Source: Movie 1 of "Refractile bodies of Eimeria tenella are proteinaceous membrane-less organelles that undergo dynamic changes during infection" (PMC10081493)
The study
The authors use live confocal imaging, fixed-cell staining and serial block-face electron microscopy to study organelles of E. tenella sporozoites, a chicken parasite, before and after they invade cultured MDBK (bovine kidney) cells. Freshly purified sporozoites carry two large refractile bodies, a smaller anterior and a larger posterior one, of unknown function.

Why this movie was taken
It is the live, higher-magnification (63x objective) view of refractile bodies in a sporozoite in an infected MDBK culture, with no drug, at 41°C and 5% CO2. Red is Nile Red, which labels the refractile bodies. It is a single fluorescence panel from continuous confocal z-stack imaging; whether frames are projections or single planes is not stated. There are 70 frames; the printed clock runs from 0.0 to 517.5, presumably seconds (about 7.5 s per frame). Scale bar 5 µm. The exact time after infection is not given.

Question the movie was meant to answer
How do the refractile bodies of a sporozoite behave over minutes in living infected cultures, in position, shape, size and number?

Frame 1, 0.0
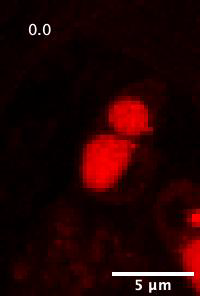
An *Eimeria tenella* sporozoite is a crescent-shaped, motile cell that enters host epithelium using apical secretory organelles and an actin-myosin motor beneath its pellicle. It also carries two refractile bodies, dense and rich in protein, with the nucleus usually lying between them. Other work has found proteins such as SO7 and an aspartyl protease in these bodies, and they dwindle as the parasite develops inside its host cell, so a storage role is suspected but unproven. Nile Red, a dye that fluoresces in lipid or other hydrophobic surroundings, marks them here. The movie asks whether they stay fixed or move, deform, fuse or divide over minutes in an undrugged culture.

At the start, this sporozoite still has two separate bodies: a rounded one about 2.4 µm across, and a larger, tapered one about 3.5 µm long. By size, these are probably the anterior and posterior bodies. Only a thin, dim gap separates them, leaving little room for a nucleus directly between them, so it may lie to one side or out of focus. Both stain strongly and fairly evenly, though near-saturated signal could hide internal structure. Small projections near the facing sides could be contact sites or scan distortion from movement. The sporozoite's outline is unlabelled, so this frame cannot establish whether it is inside a host cell. A neighbouring pair is probably another parasite; the faint granular staining is probably host lipid and membrane.

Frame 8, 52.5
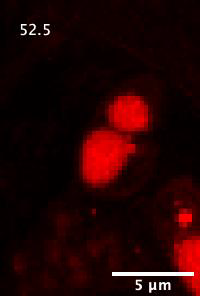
The sporozoite keeps its two refractile bodies separate over these 52 seconds. Both shift together by about 0.2-0.3 µm, toward the smaller body's end, while their centres stay about 3 µm apart. The larger body's facing end rounds from flat to gently domed, but the dim gap neither narrows nor brightens clearly, so there is no sign that their contents have mixed. A smooth shape change in under a minute suggests soft, deformable bodies, though slight cell rotation or focus drift could look similar.

The small knob on the larger body's flank persists and becomes more distinct, so it is probably real, but it is barely resolved and its sharp outline may come from image compression; the smaller body's spur largely fades. The knob could be a bud, a small satellite globule or an adjoining lipid droplet. A faint curved rim beside the larger body probably marks the sporozoite's edge, and the dim space inside could hold the displaced nucleus.

The neighbour's bodies move sideways instead, the small one by about 0.8 µm and the large one by about 0.4 µm, while the faint host granules hold their place. Both movements are therefore probably local, from each parasite adjusting its position or its bodies shifting inside it, rather than stage drift.

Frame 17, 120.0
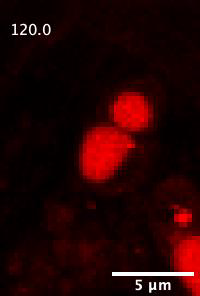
The sporozoite's two refractile bodies stay closely apposed without merging. A dim seam persists between them at about the same brightness, and each keeps roughly its own size and proportions. If they were low-viscosity droplets in direct contact, they would probably coalesce within seconds. Their persistence over two minutes therefore suggests a boundary layer, thick gel-like contents, or a gap too narrow to resolve here. Simple overlap at different depths could also make them look closer than they are.

The smaller body slides about 0.2 µm sideways across the larger one's facing end while the larger body stays in line, so the pair pivots by about 4° without its centres drawing closer. This may be a small tilt of the cell or one body rolling against the other. The flank knob thins to a sliver but neither detaches nor clearly grows, so budding gains no support; at this thickness its shape cannot be trusted.

Both bodies also shift about 0.2 µm toward the smaller body's end. The neighbouring parasite's large body moves only about 0.1 µm, mostly in another direction, and the host granules barely move, so shared drift does not explain the shift; it is probably small local movement in or of the parasite.

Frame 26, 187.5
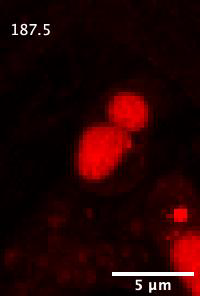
The sporozoite's two refractile bodies remain distinct, with no division or clear change in size over these 67 seconds, but the seam between them begins to fill. From about 157 onward it brightens with Nile Red, from a little over half to about 70 per cent of the bodies' own signal, and the faint bridge across it widens from about 0.8 to 1.1 µm. Their centres draw together by no more than about 0.1 µm, so this is a change at the junction rather than a clear approach. It may mean that the last gap is closing below the resolution of the image, or that the first contact is forming; slight overlap in depth could also raise the signal. Three minutes of close apposition still point to a barrier or very viscous contents.

Both bodies shift about 0.2 µm in the same direction, but the neighbouring parasite's bodies and the host granules move by a similar amount, so this is drift, not transport.

The flank knob stays in place on the larger body through most of the interval, then blends into a blunter shoulder beside the brightening seam, too briefly to call resorption.

The faint rim and dim interior beside the larger body also persist. Their rounded profile is probably the parasite's edge or a surrounding vacuole, and the unstained space could hold the nucleus, but neither is labelled.

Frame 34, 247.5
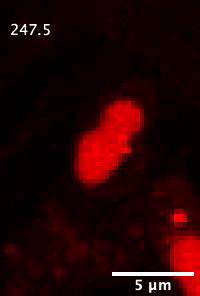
The sporozoite's two refractile bodies now appear to be fusing. The dim seam is still present at 195, fills with Nile Red signal by 210, and then becomes a neck that broadens to nearly the smaller body's width by 247.5. The smaller body moves about 0.5 µm, while the larger body and the neighbouring parasite move only about 0.2 µm, so drift cannot explain the whole approach.

Surface tension probably widens the neck once the bodies touch, as in merging droplets. Two lobes remain after about 40 seconds, suggesting viscous contents. The earlier lack of merging may therefore reflect a narrow gap or a barrier that has since given way, rather than a permanent boundary. If membranes enclose the bodies, they would have to fuse too.

The first bright spot in the junction appears beside the flank knob, which persists, so the knob may mark a contact site. Rotation that overlaps the bodies in depth remains possible; rounding into one body would favour true fusion.

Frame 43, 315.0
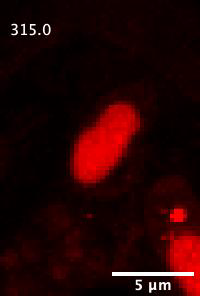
The sporozoite's two refractile bodies continue to merge into one. The neck fills out mainly by 285, and the notched pair becomes a smooth, tapered capsule with only a shallow waist on one side. Its overall length falls slightly, from about 5.9 to 5.6 µm, as expected if surface tension is drawing the joined material together. If the bodies are round in cross-section, the capsule's volume is about 20 µm³, the same as the two bodies had together, so the material appears to be combined rather than lost. Progressive smoothing makes chance overlap in depth less likely, though near-saturated Nile Red signal cannot prove that the contents have mixed.

The flank knob blends into the widening neck by about 270 and does not reappear, so it was probably part of the refractile material or was taken up by it; nothing buds off.

About 100 seconds after the gap filled, the merged body is still roughly twice as long as wide. Its contents are probably viscous or gel-like, but the narrow sporozoite, or a membrane around the body, could also hold it elongated. It shifts sideways by about 0.25 µm, against about 0.1 µm for the neighbouring parasite, so drift explains only part of this and the rest is probably local.

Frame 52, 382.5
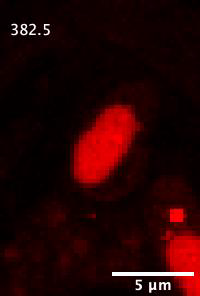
The sporozoite's merged refractile body keeps relaxing, but slowly. The shallow waist marking the former junction largely fills in, mostly after 345, and the end derived from the smaller body becomes broader and blunter. That end draws back about 0.2 µm while the opposite end stays put, so this is shape change rather than drift. No seam reopens, which further favours true fusion over overlap in depth.

Roughly 170 seconds after the gap filled, the body is still about 5.5 µm long and clearly elongated. Such slow rounding fits viscous or gel-like contents. The faint rim still encloses a dim space beside the larger end; if it is the parasite's edge, the cell has room on that side, making simple squeezing by a narrow sporozoite less likely. A nucleus in that space could still press on the body.

A faint bump on the smaller end's flank near the close is too slight to call budding. The neighbouring parasite's two bodies remain separate, so fusion is not synchronous between these cells.

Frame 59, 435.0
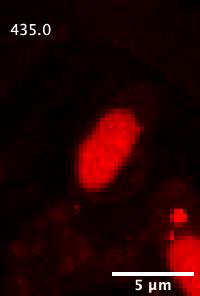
The sporozoite keeps its refractile material as one fused body. No seam reopens, and rounding continues only slowly: length falls by about 0.1 µm, the body is still nearly twice as long as wide, and a slight step still marks the former junction on one side. About 225 seconds after the gap filled, this favours very viscous or gel-like contents, or an outer layer that resists surface tension.

The body shifts gradually by about 0.3 µm, partly sideways and partly toward its larger end. The neighbouring parasite's bodies move about 0.15 µm sideways, which accounts for most of the sideways part. The shift toward the larger end is only partly shared, so some of it is probably local: either the whole sporozoite adjusts its position or the body settles within it. A faint, tapered halo extends about 2 µm beyond the smaller end and seems continuous with the rounded rim near the larger end. It may be the cell's apical end, supporting the smaller body's identification as anterior.

The bump on the smaller end's flank is visible in nearly every frame, so it could be a real small globule or protrusion, but it is too small for its shape to be trusted. It neither grows nor detaches, so budding remains unsupported.

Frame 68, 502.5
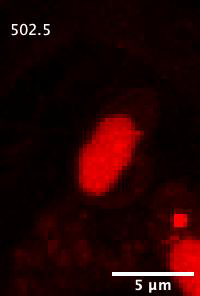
The sporozoite keeps a single fused refractile body, now about 290 seconds after the gap filled. It is still rounding, but very slowly: length falls by only about 0.1 µm over these 67 seconds, to roughly 5.2-5.4 µm, and a step still marks the former junction on one flank. Such gradual relaxation fits very viscous contents, while gel-like contents or a resisting outer layer could also produce it; nothing here separates them. The body shifts about 0.3 µm toward its larger end, but the neighbouring parasite's small body moves about 0.2 µm the same way, and the faint apical halo beyond the smaller end moves with it. The whole cell and its surroundings are therefore shifting, mostly by drift, rather than the body travelling through the parasite.

The small globule on the smaller end's flank alternates between a thin spur and a blunter bump from about 480 onward. It is only about one pixel row thick, so the changes in its shape are probably not biological. It does not detach, so it could be an attached lipid droplet or a minor irregularity of the surface, with no sign of budding.

The neighbour's two bodies still have not fused.

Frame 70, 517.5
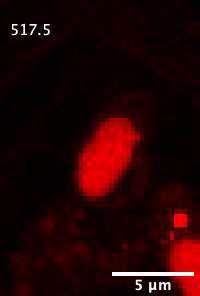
The sporozoite ends the movie with one fused refractile body, about 305 seconds after the gap filled. It shows no renewed separation or clear change in size over these last 15 seconds. The step at the former junction looks softer, but this is too small and brief to show renewed rounding. Both ends of the body shift about 0.1-0.2 µm toward the larger end while the neighbour's small body stays put, so any movement is probably local, though it is near the pixel limit.

The flank spur blunts into a short nub by 510 and stays that way, within the range of its earlier flicker.

Overall, two bodies became one in this sporozoite without drug, with joining in tens of seconds and slow, incomplete rounding. The neighbour's bodies remain separate, so the two parasites are not synchronous, perhaps because they differ in state or timing. In other work, schizonts in this host cell line each held a single refractile body at 48 hours (PMC7590826), so fusion could be an early step toward that arrangement. Nothing here shows the trigger or the function.

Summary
An *Eimeria tenella* sporozoite carries two dense, protein-rich refractile bodies. Other work suggests that they store material used as the parasite develops. Nile Red shows them joining here. Until about 150 the sporozoite keeps a rounded body (about 2.4 µm) and a larger, tapered one (about 3.5 µm), probably anterior and posterior, closely apposed across a dim seam. The seam brightens gradually from about 157 and is filled by 210. The smaller body's far end then draws in as the neck broadens through 247.5, and by 315 the pair is one tapered capsule about 5.6 µm long. Surface tension probably drives this smoothing, but rounding then slows without stopping: the body is still about 5.3 µm long and nearly twice as long as wide at the end. Its contents are therefore probably very viscous or gel-like, or an outer layer or the cell's shape holds it elongated. A neighbouring parasite keeps its two bodies separate throughout. The trigger and function of fusion remain unseen.

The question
The movie answers this partly. Number is clearest: two bodies at 0 and 120 become one by 315, and it stays single at 435 and 517.5, with no fission. Shape changes from a notched pair to a blunt capsule. Size is conserved: if the bodies are round in cross-section, their combined volume is about 20-21 µm³ before and after, which suggests coalescence rather than loss of one, though near-saturated signal limits this. Position changes modestly. Small shifts of 0.2-0.3 µm are partly drift and partly local. As the material shortens, its leading end draws back from the faint, presumed apical tip of the cell, from about 1.5 to 2.2 µm. Overlap in depth is unlikely but not excluded, and mixing of contents is unproven. One cell at an unknown time after infection, with its host boundary unlabelled, cannot show how common fusion is. In other work, 48-hour schizonts in MDBK cells each contain a single refractile body (PMC7590826), which fits fusion as an early step but does not prove it.

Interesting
1. Joining takes tens of seconds, but rounding is incomplete after about 305 seconds. The contents may be very viscous, gel-like, or confined by a membrane or the cell. Confidence is moderate. Photobleaching half of a body with a tagged refractile-body protein would test internal mobility, and a membrane or pellicle marker would test confinement.

2. The seam brightens for about 50 seconds before a clear neck forms, and the first bright spot in the junction appears beside a small knob on the larger body's flank. The brightening could be a closing gap or a first narrow contact; the knob could be a contact site, an adjoining lipid droplet or partly a compression effect. Confidence is moderate for the brightening but low for the knob's role. Faster, higher-resolution volumes, followed by electron microscopy of the same cell, could distinguish these.

3. The neighbour's bodies stay apart, and a tiny spot recurs beside its larger body from about 172 onward. Fusion may depend on each parasite's age or stage, and the spot could resemble the knob, though it is as poorly resolved. Confidence is high for the difference in behaviour but low for the cause. Following many synchronised parasites with a host-vacuole marker would test timing.

